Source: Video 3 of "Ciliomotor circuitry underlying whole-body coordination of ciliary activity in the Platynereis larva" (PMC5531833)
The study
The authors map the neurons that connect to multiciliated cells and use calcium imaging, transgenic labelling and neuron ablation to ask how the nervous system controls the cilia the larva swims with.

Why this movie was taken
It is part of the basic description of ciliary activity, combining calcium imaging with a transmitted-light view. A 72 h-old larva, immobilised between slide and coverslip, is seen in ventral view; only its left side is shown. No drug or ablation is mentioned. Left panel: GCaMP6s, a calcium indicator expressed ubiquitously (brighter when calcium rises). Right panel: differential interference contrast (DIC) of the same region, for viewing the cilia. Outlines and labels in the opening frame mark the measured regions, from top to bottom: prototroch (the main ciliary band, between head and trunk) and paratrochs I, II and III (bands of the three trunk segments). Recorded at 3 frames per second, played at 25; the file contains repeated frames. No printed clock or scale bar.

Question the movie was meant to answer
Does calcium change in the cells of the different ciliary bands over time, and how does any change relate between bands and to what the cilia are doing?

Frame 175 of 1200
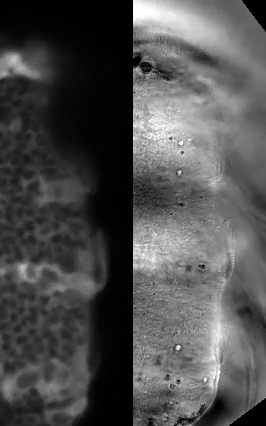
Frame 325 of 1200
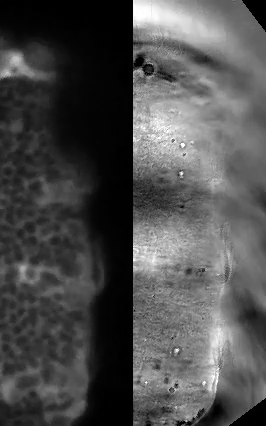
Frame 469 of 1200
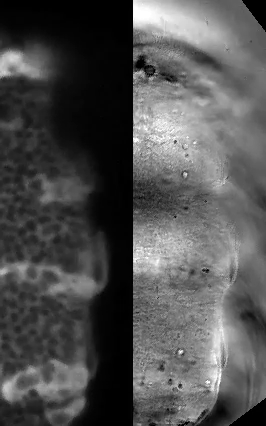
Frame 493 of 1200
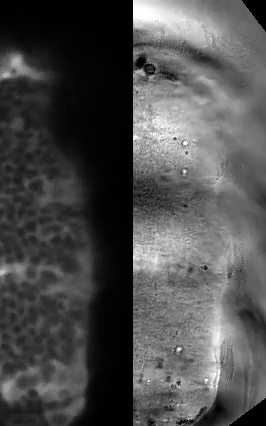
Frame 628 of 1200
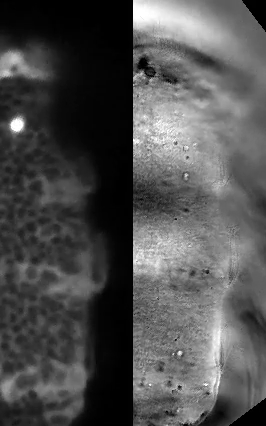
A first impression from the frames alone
A single round cell flashes on its own slow, fairly regular rhythm. Seen: the cell is intensely bright at 343, 628 and 924 and fading at 650 and 940; the full record places five flashes near 111, 341, 625, 921 and 1169, spaced about 230-300 file frames against about 46 for closures. The flashes fall while closure builds, ends, is under way or is about to start. Inference: it is probably a separate oscillator or a spontaneously active sensory, neural or gland cell. About five or six closures separate successive flashes, so a loose slow coupling cannot be excluded with only five events. Its identity is not explained by the background.

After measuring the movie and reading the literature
A larval cell flashes apart from ciliary rhythm
In one immobilised worm larva, one small round cell behind the main ciliary band lit up with calcium five times, 77-99 seconds apart, with no common timing relative to the roughly 16-second ciliary closures, although five flashes are too few to rule out a weak link.

What cannot be settled here comes first: the cell's identity, whether its firing is intrinsic, whether it repeats in other larvae, and whether it is periodic. Everything below concerns one cell in one larva, five flashes and four intervals.

The observation holds. A small round cell behind the prototroch, near the left image edge, flashes at file frames 111, 343, 625, 921 and 1167. Brightness at least triples, saturating at the peak, and fades smoothly over several seconds. At 3 frames per second the spacing is 77-99 s; the Fig 1G scale bar supports that time base. Splicing, drift and stray light do not explain it.

All bands pulse together about every 16 s. Four of the five flashes can be given a closure phase: 0.12, 0.64, 0.39 and 0.90, which is no common phase. The whole trace is uncorrelated with paratroch II (r 0.06). Closures and movement did not detectably change after the four flashes tested. A structure just medial is clearly closure-locked (0.67 after local subtraction) and does not rise at the last two flash onsets, so the method can see locking next door.

Some results count against full independence. Between flashes the cell's r with paratroch II is 0.19, just outside its null. It falls to -0.06 after subtracting a ring, but that ring includes the locked neighbour and may over-subtract. One lag gives -0.31 without a null. The cell and its neighbour brighten together at frames 1 and 735. No strong locking is the safe statement; weak coupling remains possible.

Regularity is weaker still. Four intervals with CV 0.11 are more even than Poisson, but a 150-frame refractory period reaches p 0.05. If the bright start at frame 1 is an earlier flash, the CV becomes 0.25.

The position roughly matches Ser-tr1, but the paper shows that neuron in antiphase with the bands and Loop in phase; this cell shows neither at zero lag. A neural, sensory or gland nature is inference. Excitation by laser or compression is untested.

Other cells or spots also flash in this movie and, irregularly, in Videos 4 and 9. Those movies do not show this region.

Figs 1F and 1G, the only panels of this experiment, neither mark nor trace the cell, and the text passages read do not mention it. The nearest known case is slow 35-70 s activity of juvenile apical-organ cells (PMC6223215). What remains new is one trunk cell with slower, unstimulated flashes recorded alongside closures: a modest new case of a known kind.

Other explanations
The first three and the stress rival compete with the best explanation; random firing is compatible with it.
1. Ser-tr1 serotonergic ciliomotor neuron, about 0.12. For: my estimate from Fig 8C puts its soma at about 28% of the prototroch-paratroch I distance and 21% of half-width, against about 35% and 20% here, taking the left image edge as the midline (assumed). Against: the points plotted in Fig 8E all lie at about -0.5 or below, with Ser-tr1 identity checked in n = 11 photoactivated larvae; here r is 0.06 (whole trace) and 0.19 / -0.06 (quiet). The lag -12 value of -0.31 is not a zero-lag anticorrelation.
2. Loop neuron, about 0.03. Against: more lateral (about 50% of half-width) and synchronous with closures in the paper.
3. Loose coupling to the closure rhythm, one flash per 5-6 closures, about 0.12. Four phases cannot exclude it, and the quiet-period findings leave room for it.
4. Random firing with a long refractory period instead of an oscillator, about 0.4.
5. Firing caused by laser light, compression or cell stress, about 0.15. Flashes recover to baseline, but baseline F0 rises slowly and there is no unilluminated control.
6. Image artefact (splice, drift, focus, stray light), <0.01: flashes last many frames, decay smoothly and stay in one place.

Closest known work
Nearest: PMC6223215 (opened at passages). Apical-organ cells of early juvenile Platynereis show slow large calcium fluctuations in 13 of 35 animals, typically 35 s, about 70 s in two, possibly entrained by flow pulses. Same: slow large transients in non-ciliomotor cells. Differs: head, synchronous pair, flow-stimulated, older. Left as new: one trunk cell, 77-99 s spacing, no applied stimulus, recorded together with closures.
PMC5531833 (opened, source): MC cycle median 71 s in 96 larvae. Same: spontaneous and slow. Differs: the identified ciliomotor cells are described as in or out of phase with the bands.
PMC4182423 (opened at passages): melatonin-driven ventral cholinergic neuron at 0.31-0.43 Hz; much faster.
PMC12387772 (opened at passages): cell catalogue offering candidate neurons, glands, nephridia; no activity record in passages read.
PMC6294549, PMC7017327 (opened at passages): no such cell found.
PMC11412693: search abstract only, not opened.

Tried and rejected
- Flash-triggered difference maps for a neurite or partner cell: only a halo, no consistent partner in view.
- Medial strip as a process of this cell: it resembles one in stills (frames 1 and 735), but its trace follows closures and not all flashes. Not claimed; a shared process cannot be fully excluded.
- Hidden antiphase baseline (Ser-tr1 signature): not found at zero lag; lag -12 gives -0.31, without a null.
- Flash effect on closures or movement: none, weak power.
- Nearby-disc nulls: a check spread -0.34 to 0.37, a check contaminated by labels; neither decisive.
- Other cells in this movie: a V-shaped cell once (881); a posterior spot at 595, 1001 and weakly 813; spots at (304,52) twice; three other spots once. Sporadic flashing is common; of the spots I traced, this is the only one with repeated, evenly spaced large flashes.

